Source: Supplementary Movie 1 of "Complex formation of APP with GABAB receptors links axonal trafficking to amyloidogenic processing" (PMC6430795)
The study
The authors ask which proteins bind the GB1a subunit of presynaptic GABA-B receptors, and what the binding means for where the receptor is found in neurons and for the processing of APP, the amyloid precursor protein.

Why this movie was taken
To watch APP/GB1a complexes in living cultured mouse hippocampal neurons. Neurons were transfected with APP and GB1a, each tagged at its C-terminus with one half of the fluorescent protein Venus (APP-VN and GB1a-VC). Venus fluorescence (green) is reconstituted when the two tagged proteins come together, so green reports the complex, not either protein alone. No drug treatment is mentioned. Single panel, one channel, live point-scanning confocal, 63x objective, heated stage. The methods give 1 frame per second; with 298 frames this is about 5 min. No clock or scale bar is printed. The supplement says the movie concerns the axon, but nothing in the frames labels which process is the axon.

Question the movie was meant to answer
Do the green APP/GB1a signals in the axon change position over time, and if so, in which direction and how?

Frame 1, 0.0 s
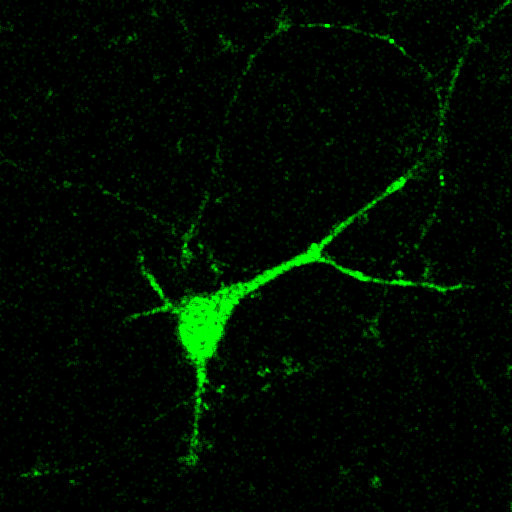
This hippocampal neuron makes APP and GB1a, both membrane proteins, in its soma and must ship them along its processes. GB1a is the subunit that takes GABA-B receptors to presynaptic terminals, where they restrain transmitter release. In other neurons, APP rides in vesicles that kinesin-1 pulls outward along axonal microtubules at a micrometre or more per second, while dynein carries cargo back. If APP and GB1a share a carrier, their complex should move the same way, and that is what the movie tests. Reconstituted Venus is essentially irreversible, so it marks where paired proteins are but cannot show them separating, and overexpression may favour pairing.

At the start, the complex already fills the soma, consistent with a large pool in the secretory pathway, though saturation hides its organelles. It extends almost continuously into the thick, branching process and the shorter ones, which taper like dendrites. The thin, long process that loops far from the soma carries much less complex, concentrated in discrete puncta on a faint thread. Its even calibre makes it the probable axon, though its origin cannot be traced with certainty. The puncta could be transport vesicles, stationary endosomes or complexes held at boutons; one frame cannot tell which are moving, or in which direction.

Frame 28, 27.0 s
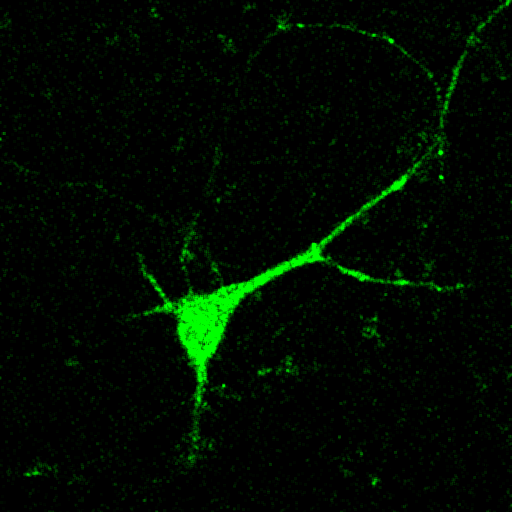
Complex-bearing carriers are already travelling along the probable axon while other complexes stay put. The bright spot near the top of the loop is one carrier throughout: it advances about 8 µm toward the tuft in 27 s, or 0.3 µm/s (soma taken as about 15 µm wide). A second starts just below the fixed punctum on the descending stretch, passes it within 5 s, and by 18 s stands just short of the crossing with the thick branch, where it slows. Both go the same way round the loop, along the process and without reversing, as motor-driven vesicles or endosomes would and diffusing ones would not. The puncta at the far bend and on the descending stretch keep their places, so these are probably paused carriers, endosomes or boutons. Without a known axon origin, outward and inward runs cannot yet be told apart.

The soma and thick dendrite-like branch hold steady. The loop's soma-side arm fades while the branch beyond the crossing sharpens, more likely focal drift than lost complex. That sharpening suggests the process leaving past the crossing continues the thick branch, with the thin axon merely crossing it.

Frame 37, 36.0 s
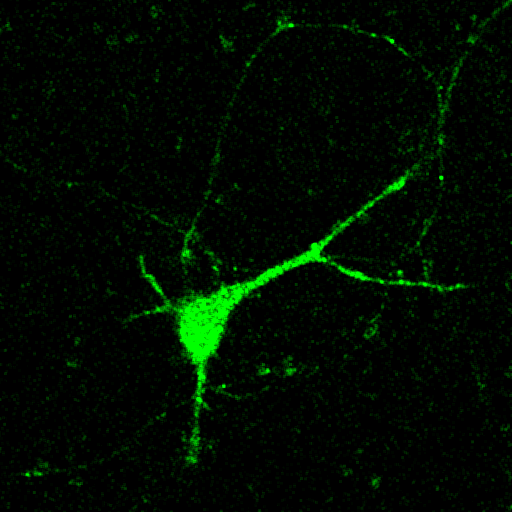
Both carriers keep travelling in the same direction while the focus shifts around them. The one near the top of the loop advances about 3 µm in 9 s toward the tuft, and the one on the descending stretch advances a similar distance to reach a fainter, stationary spot at the crossing. The puncta at the far bend and lower on the descending stretch hold position, so this is not sideways drift. Motor-driven transport at about 0.3 µm/s explains both steps (soma taken as about 15 µm).

By 36 s, the loop's soma-side arm and several other thin neurites reappear together while the thick branch dims beyond the crossing. Complex could not refill so many processes at once, so this is focal drift. The thin process now runs from near the cluster of short processes above the soma, around the loop, past the crossing and down toward the side branch. An axon leaving the soma region at the cluster would look like this, and both carriers would then be moving inward. However, a fainter thread also leaves the fork of the thick branch toward the lower end of the descending process. If the axon starts there, both carriers are moving outward, so the direction of the traffic is consistent but its polarity is not known.

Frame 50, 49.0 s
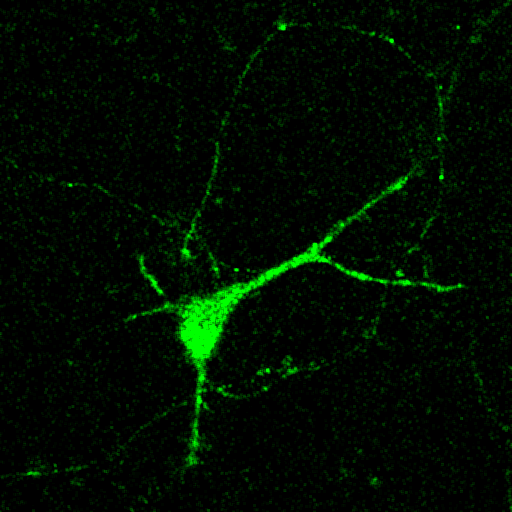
Transport is visible on two thin processes at once. The carrier on the loop advances about 3 µm in 13 s and reaches the tuft by 49 s, so the single spot there is that carrier arriving. Two further puncta travel together on a thin process that leaves the short-process cluster for the primary dendrite. They move away from the cluster by about 6 µm, roughly 0.5 µm/s (soma taken as about 15 µm), so more than one process carries complex on motors. The second loop carrier cannot be separated from the fixed spot at the crossing and may be pausing there. Puncta at the far bend and on the descending stretch stay put, as expected of protein held in boutons or stationary endosomes.

The thick branch dims further beyond the crossing while thin neurites sharpen, so focal drift continues. The descending stretch stays visible as a separate beaded thread, supporting a crossing.

A faint process now links the region below the side branch, in an arc, to the base of the lower dendrite. It gives the thin process another possible root, besides the cluster and the fork of the thick branch, so the axon's polarity stays open.

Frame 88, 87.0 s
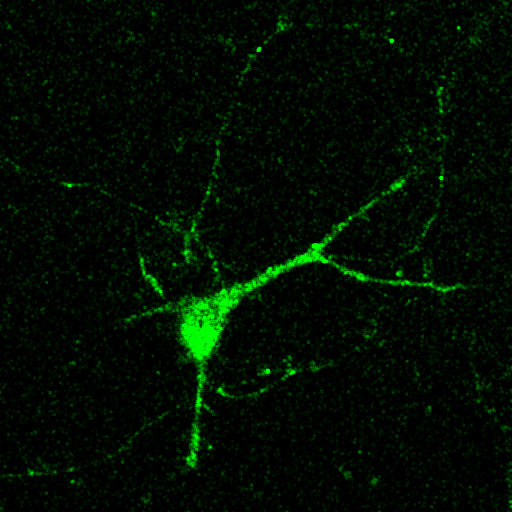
The loop carrier pauses at the tuft and then resumes in the same direction down the soma-side arm. It barely moves from about 50 to 60 s, then leaves the tuft and covers about 8 µm by 87 s, near 0.3 µm/s (soma taken as about 15 µm). The compact, bright punctum on the arm is therefore this carrier, which came through the tuft and not up the arm. A motor-driven vesicle held briefly at a branch-like site and then released would behave this way.

A second carrier, probably the one last seen at the crossing, emerges above it at about 62 s and climbs some 8 µm toward the far bend at a similar pace. The pair on the thin process from the cluster reaches the primary dendrite at about 70-80 s and is lost in its brightness. The puncta at the far bend and on the lower descending stretch have not moved, so lateral drift cannot explain these runs.

The descending process now curves back along a faint thread to the fork of the thick branch, while the arc below the soma remains a second candidate root. An axon arising from a dendrite is known in other hippocampal neurons (PMC5684645), and on that reading the loop carriers are moving outward. The soma and thick branch look thinner and grainier, more likely focus or bleaching than export.

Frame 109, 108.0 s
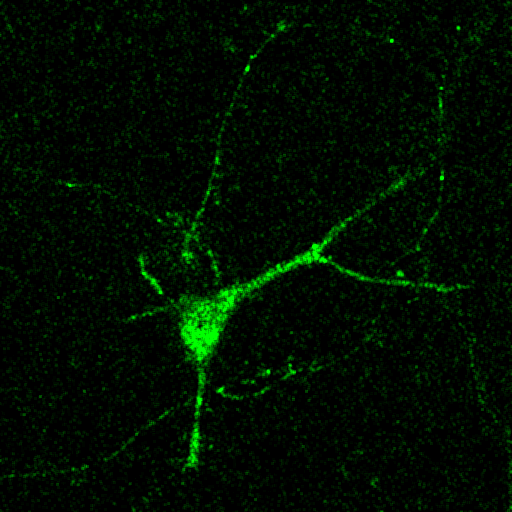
The carrier on the soma-side arm keeps travelling away from the tuft. It nearly stops at about 85-90 s, then moves on steadily and passes a fixed spot on the arm at about 98-100 s. That spot was there before and remains afterward, so any hesitation there is the overlap of two complexes. It covers about 6.6 µm in 21 s, or 0.3 µm/s (soma taken as about 15 µm), while puncta at the far bend and on the descending stretch stay put. In other neurons APP vesicles average about 1.6 µm/s outward and 0.8 µm/s inward (PMC6896704), whereas axonal GB1a puncta most often move at 0.1-0.2 µm/s (PMC3428321), so this carrier's pace lies between them.

The second loop carrier slows as it reaches a fixed spot at the upper end of the descending stretch and is last distinct there at about 104 s. On the thin neurite beyond the lower dendrite, a punctum that had been still begins to move somaward after about 95 s, gaining roughly 3 µm by 108 s.

The arm run would be retrograde if the axon begins near the short processes above the soma, anterograde if it begins at the fork; neither is settled. The soma and thick branch dim together by 108 s, too abruptly and broadly for export; a focus change is likelier.

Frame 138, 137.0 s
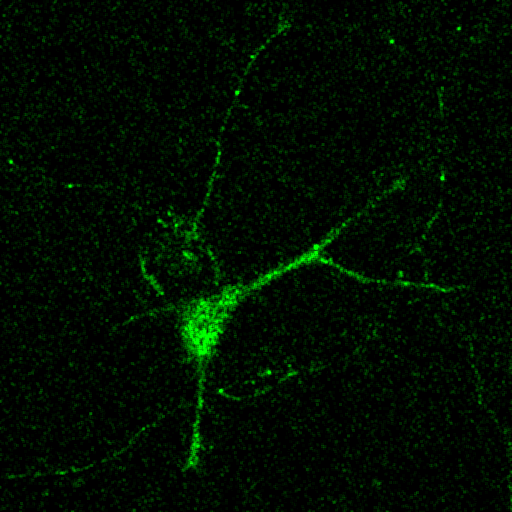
The same carrier continues down the soma-side arm in the same direction, but its progress remains uneven. It moves fastest at about 108-113 s, advances more slowly until about 127 s, then nearly stops. Over the interval it covers about half a soma width, perhaps 0.27 µm/s including pauses if the soma is about 15 µm wide. The fixed spot it passed stays in place, as do the puncta at the far bend and on the descending stretch. A motor-driven endosome or vesicle that repeatedly stalls, through opposing motors or local tethering, could explain this; diffusion would be unlikely to sustain one direction.

Two other carriers are moving at the same time. One enters from the field's edge at about 120 s on the thin neurite that leads to the short processes, and gains about 2 µm inward by 137 s, while the brighter punctum nearer the soma does not move. The other, on the neurite beyond the lower dendrite, goes about 6 µm somaward, halting for some seconds at about 122-132 s. Separate processes therefore carry complex independently. Axon polarity remains unresolved, so motion down the soma-side arm still cannot be called retrograde.

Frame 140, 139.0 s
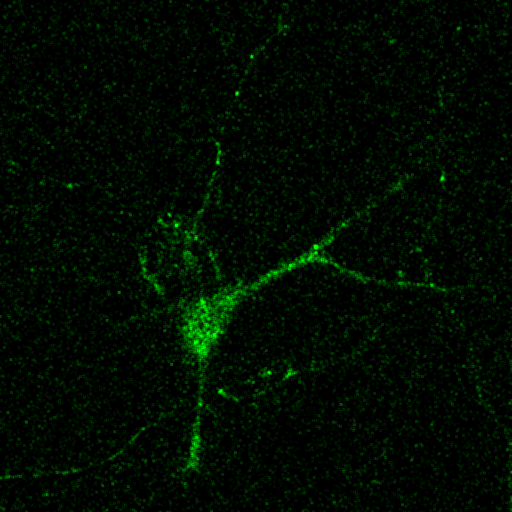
The travelling carrier remains stalled on the soma-side arm, in line with the near stop seen before 137 s. Its punctum and the fixed spot it passed keep their positions and spacing while the thread around them fades. At its earlier average pace the carrier would have covered only about 0.5 µm in 2 s, so this extends the pause without showing whether the motors have let go, are opposed, or are held by a tether.

The complex has probably not been lost elsewhere. By 139 s the soma, thick branch, several thin neurites and scattered puncta all dim within about two seconds, too widely for transport or degradation, so a focus shift is likelier. The punctum near the field's edge is sharp at 138 s and only a faint smear at 139 s. Because its neighbour dims too, this is not evidence of departure. Its steady inward shift since about 120 s, against a neighbour that stayed put, still favours a carrier that entered from outside the field.

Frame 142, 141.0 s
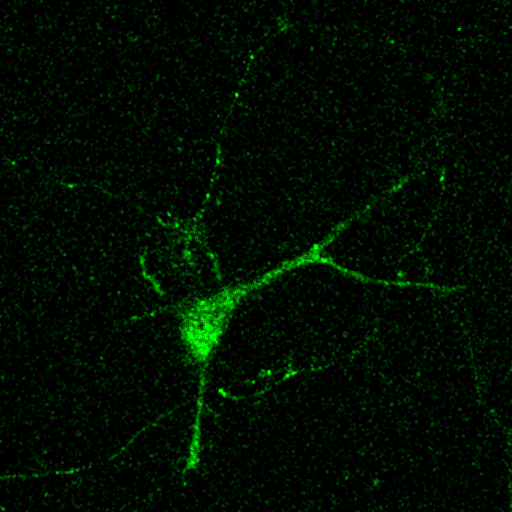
The complex was still in these processes at 139 s and had only slipped out of focus. Within 2 s the soma, the thick branch, the thin neurites and the short process beside the soma all regain signal together, faster and more widely than synthesis or transport could manage. The punctum near the field's edge is sharp again by 140 s, so its carrier did not depart.

The travelling carrier remains paused on the soma-side arm. Any shift is about half a micrometre at most, too small to call a restart, and the spot behind it also holds. A punctum becomes distinct lower on the arm at 140 s and stays put at 141 s; with everything refocusing, it was probably already there.

The arc below the soma is again a continuous thread, so it remains a candidate root for the thin process. Its bright end stops short of the lower dendrite and its link to the descending process is not visible here. The carrier's direction relative to the soma therefore remains unresolved.

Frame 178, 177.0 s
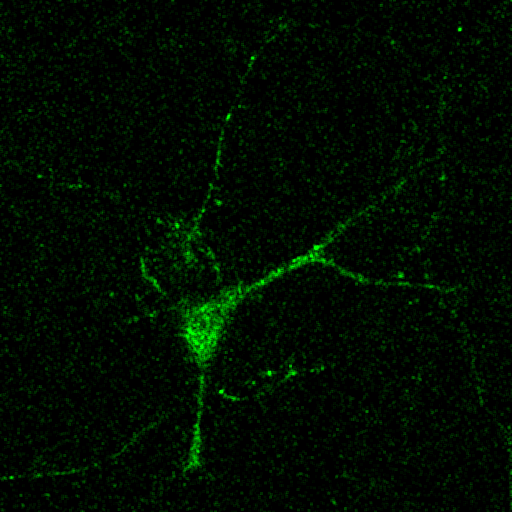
The travelling carrier has ended its pause and is moving again in its original direction down the soma-side arm. It creeps from about 147 to 165 s, then speeds up after about 168 s. It covers about half a soma width in 36 s, averaging 0.2 µm/s with a final burst near 0.5 µm/s if the soma is about 15 µm wide. The spot left behind and the far-bend punctum stay put. Reversible tethering or opposing motors could produce such a pause, with motor pulling resuming afterward.

Two more carriers move inward at a similar pace. The one from the field's edge covers about 8 µm toward the short processes while its neighbour holds; it dims around 165 s, but its path continues beyond the dim spell, so it is probably one carrier. The one on the neurite beyond the lower dendrite goes about 8 µm somaward, mostly before 162 s.

Two of these carriers head toward the short-process cluster, which would mean retrograde transport if that cluster is the axon's root, and anterograde if the axon reaches the loop from the fork. The broad dimming by 177 s again suggests focus or bleaching.

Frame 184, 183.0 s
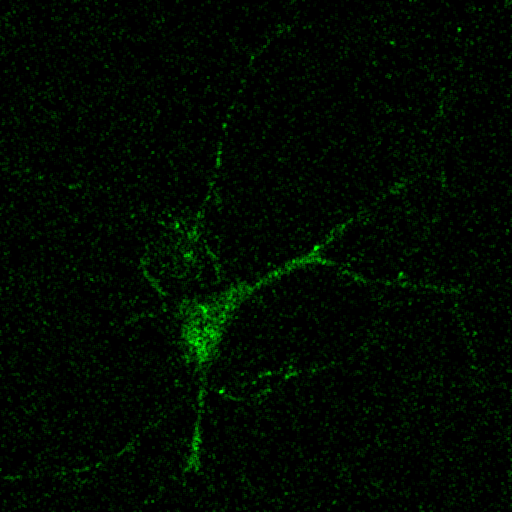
The carrier on the soma-side arm keeps travelling, still away from the tuft. It covers about 3 µm in 6 s at a fairly even pace if the soma is about 15 µm wide, matching the burst before 177 s, so the motors that resumed after the pause still seem engaged. It dims along the way, but so does everything around it, and its path is unbroken. The spot it left behind stays in place, as do the beads on the arc below the soma, so the field has not drifted appreciably.

The other two carriers are nearly still: the one from the field's edge and the one beyond the lower dendrite each shift by less than 1 µm. Carriers on different processes thus stall and run independently, which points to local control of motors or tethers.

The arc's thread extends faintly toward the side branch, approaching the lower end of the descending process, so it stays a possible root. Transport polarity remains open. The soma, thick branch and thin processes dim together, more consistent with refocusing than with loss of complex.

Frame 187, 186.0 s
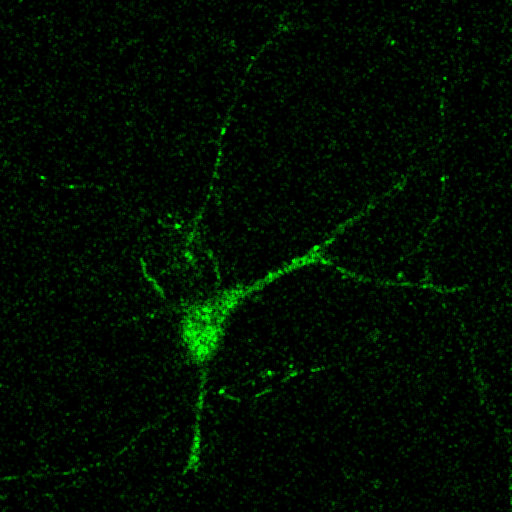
The travelling carrier remains under motor pull as it moves down the soma-side arm, away from the tuft. Its punctum advances about 2 µm in 3 s (soma taken as about 15 µm), the same pace as in the preceding seconds, so no new stall is evident. It also brightens again at the place where a continuing run would put it, which confirms it as the same carrier. The spot behind it and the far-bend puncta hold, so the shift is not drift.

The pair near the field's edge sharpens almost without moving. The outer punctum lies where the inward carrier's path leads, so this is that carrier, paused beside its stationary neighbour.

Soma, branches and thin neurites regain signal together, so the earlier dimming was mainly focus rather than bleaching or export. The refocused descending process curves toward the side branch, while the arc's extension fades, so the axon's origin and transport polarity remain unresolved.

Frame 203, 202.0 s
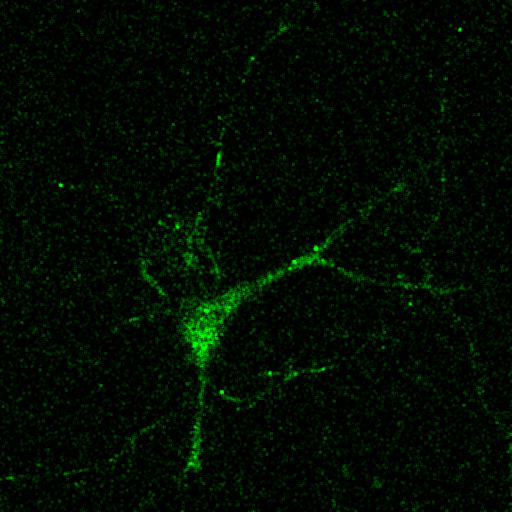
The carrier on the soma-side arm makes one of its longest runs toward the short-process cluster. It is fastest at about 191-197 s and slower afterward, and covers a little over half a soma width in 16 s, roughly 0.5 µm/s (soma taken as about 15 µm), so its motors keep it moving throughout. By 202 s its signal is elongated along the arm. It is then reaching a fixed faint bead, so overlap of the two is likelier than a stretched tubular endosome.

The outer carrier near the field's edge also resumes. It moves inward by about 6 µm, mostly by 194 s, then halts short of its neighbour, which fades. This supports a motor-driven carrier that pauses and restarts. The carrier beyond the lower dendrite is too dim at about 196-202 s to follow securely, but it reappears about 4 µm farther somaward.

The spot beside the tuft and the beads below the soma hold still, ruling out field drift. Both brighter carriers approach the cluster, as dynein-driven return traffic would if these neurites join the soma there, and as outward traffic would if the axon comes round from the fork. The fading of the descending process and soma is more likely focus or bleaching than export.

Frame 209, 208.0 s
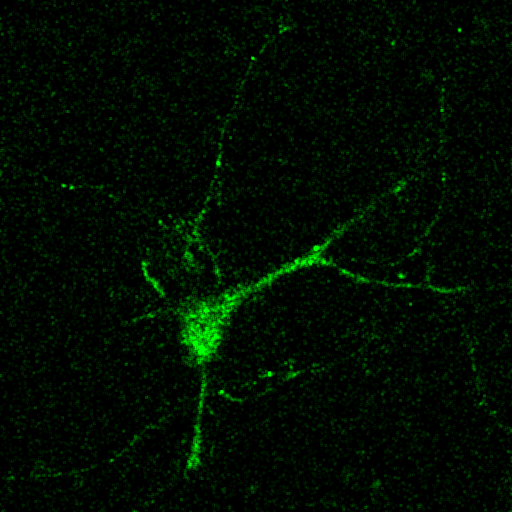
The carrier on the soma-side arm slows after its long run but does not stop. It advances about 2 µm in 6 s, near 0.3 µm/s (soma taken as about 15 µm), while its elongated signal contracts into one compact punctum. It is crossing a faint bead that was already fixed at this place, so the stretching and contraction are best read as two complexes overlapping; a tubular endosome pulling itself together remains possible. The bead site may also be slowing it, as a varicosity could.

The outer carrier near the field's edge edges inward by 1-2 µm, too little to call a run. Its neighbour reappears in place, so its fading at 202 s was loss of focus.

The soma and thick branch also regain signal, arguing against bleaching or export as the main cause of their dimming. The soma-side arm is now a continuous thread into the short-process cluster, while the descending process again curves back toward the fork. Either end could lead to the soma, so polarity stays open.

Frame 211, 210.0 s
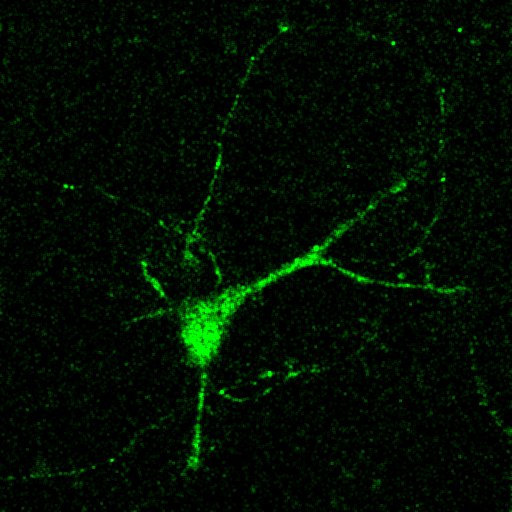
The carrier on the soma-side arm is still in its slow phase, gaining only about half a micrometre in 2 s. Its signal stretches slightly along the arm again, but it is still leaving the fixed bead and the surrounding thread brightens too, so overlap and refocusing could account for that. The spot left behind, nearer the tuft, also holds.

The outer carrier keeps edging inward by less than 1 µm (soma taken as about 15 µm), narrowing the gap to its stationary neighbour. The step is small, but it continues the same creep, as expected of a carrier whose motors are only weakly engaged or working against a tether.

Soma, branches and thin neurites sharpen together, again a focus effect. This exposes a broken thread from near the outer pair into the short-process cluster, strengthening that link. From the cluster, a short process descends almost to the base of the thick branch. If the axon joins there, both carriers have been moving retrogradely. The descending process still curves toward the fork, however, where an axon origin would make the loop run anterograde, so neither polarity is favoured.

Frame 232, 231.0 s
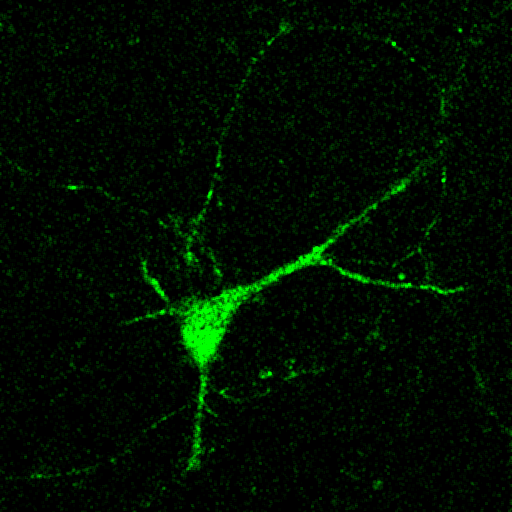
The carrier on the soma-side arm picks up speed again, still heading for the short-process cluster. It steps forward by 214 s, slows until about 228 s, then speeds up to 231 s. It covers about 9 µm in 21 s, averaging 0.4 µm/s and briefly reaching 0.6-0.8 µm/s at the end (soma taken as about 15 µm). A carrier that alternates between opposed or tethered and freely pulling motors would move this way, and the fixed far-bend punctum excludes drift.

A second, fainter carrier now sets out from the tuft at about 220 s and follows the first down the arm, about 5 µm by 231 s. Another faint punctum creeps from the upper descending stretch toward the far bend. Several carriers therefore use this process, and all go the same way round.

The outer carrier has closed on its stationary neighbour, leaving one elongated punctum where the neighbour stood. They may be touching, overlapping or fusing; light microscopy cannot separate these.

The descending process now seems to split just above the side branch, with one twig leading along a faint thread to the thick branch's fork. If the axon arises there, this one-way traffic is anterograde; the short process at the cluster keeps the opposite reading possible.

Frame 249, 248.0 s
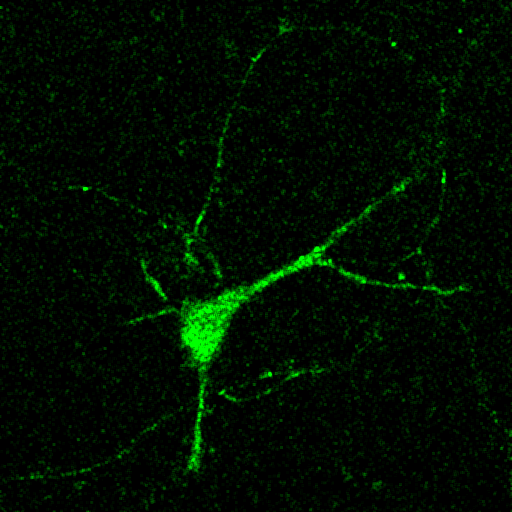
The carrier on the soma-side arm keeps its direction toward the short-process cluster with little pausing. It covers about 8 µm in 17 s, averaging 0.5 µm/s (soma taken as about 15 µm), and by 248 s its stretched signal nearly reaches the cluster. The second carrier on the arm follows it at about 0.35 µm/s and approaches the fixed spot beside the tuft. The faint one nearing the far bend has slowed almost to a stop.

The joined punctum near the field's edge also travels inward, about 4 µm in small steps, leaving only faint signal behind. Either the arriving carrier passed its neighbour, which then dimmed, or the two now move together; the neighbour may thus have been a paused carrier rather than a fixed site. On the neurite beyond the lower dendrite, the carrier that had been paused edges another 2 µm somaward. The far-bend punctum and the spot beside the tuft hold position.

From the cluster, a short process arches almost to the base of the thick branch, as a retrograde reading would need. The thread from the descending process to the fork, and the arc reaching toward the side branch, keep other axon origins possible.

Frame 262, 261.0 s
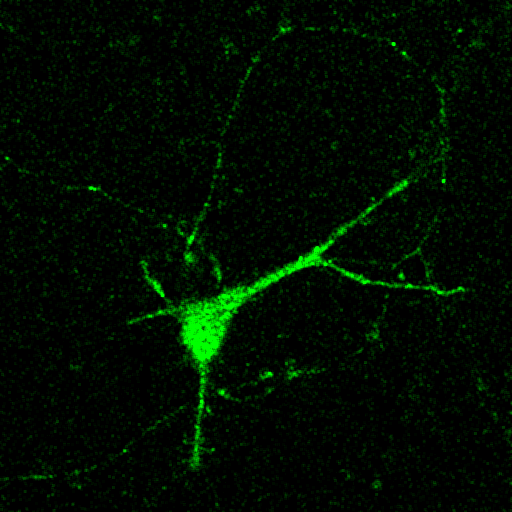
The carrier on the soma-side arm enters the short-process cluster. It slides down the last stretch of the arm until about 260 s and then stands where arm and cluster meet, just short of a bright spot already fixed deeper inside. That is about 6 µm, or nearly 0.5 µm/s (soma taken as about 15 µm), along an unbroken path. The second carrier passes the fixed spot beside the tuft at about 251 s and keeps going, so traffic down the arm is repeated and one-way. Spots beside the tuft and at the far bend hold.

The outer carrier creeps inward by about 2 µm, slowing after about 257 s, as if weakly pulled or tethered, and a new punctum starts inward behind it from the field's edge at about 260 s. The faint carrier just before the far bend brightens and resumes its approach. Beyond the lower dendrite, the carrier gains another 2-3 µm somaward.

The arc now reaches the side branch almost opposite the descending process's twig, making that axon route more plausible and arrival at the cluster anterograde. A faint thread also links the twig to the fork, while the short process reaches almost to the soma, so polarity remains open.

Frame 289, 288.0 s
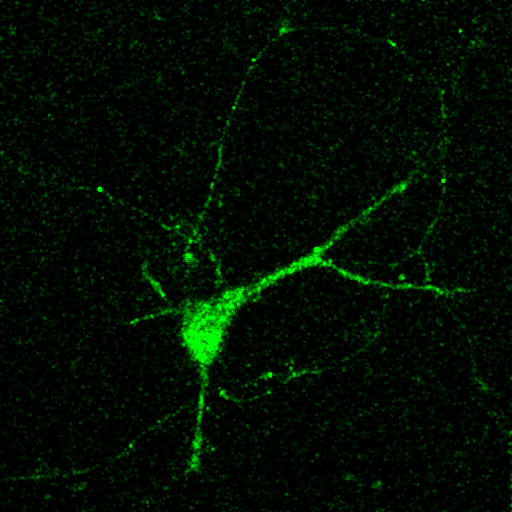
The carrier that came down the soma-side arm ends its run inside the short-process cluster. It waits where arm and cluster meet until about 272 s, then moves about 2 µm deeper and merges by 278-280 s with the spot already fixed there. The arm ends at that spot, so it could be a bouton or terminal that receives carriers, or a stop on the way to the soma.

Other carriers arrive at fixed sites in the same way. The faint one seen brightening before the far bend runs into the far-bend punctum at about 270 s and disappears in it. The second carrier on the arm keeps moving toward the cluster, about 11 µm in 27 s, or 0.4 µm/s (soma taken as about 15 µm).

The outer carrier shows a different motor state: it becomes compact and creeps inward only about 2 µm, as if weakly pulled or tethered. The carrier beyond the lower dendrite moves another 2 µm somaward and stops by about 270 s. The far-bend punctum and the beads below the soma hold, so drift is unlikely.

The arc now curves continuously up toward the side branch, but a faint process also continues outward beyond that branch, offering the descending process another route. Anterograde versus retrograde remains open.

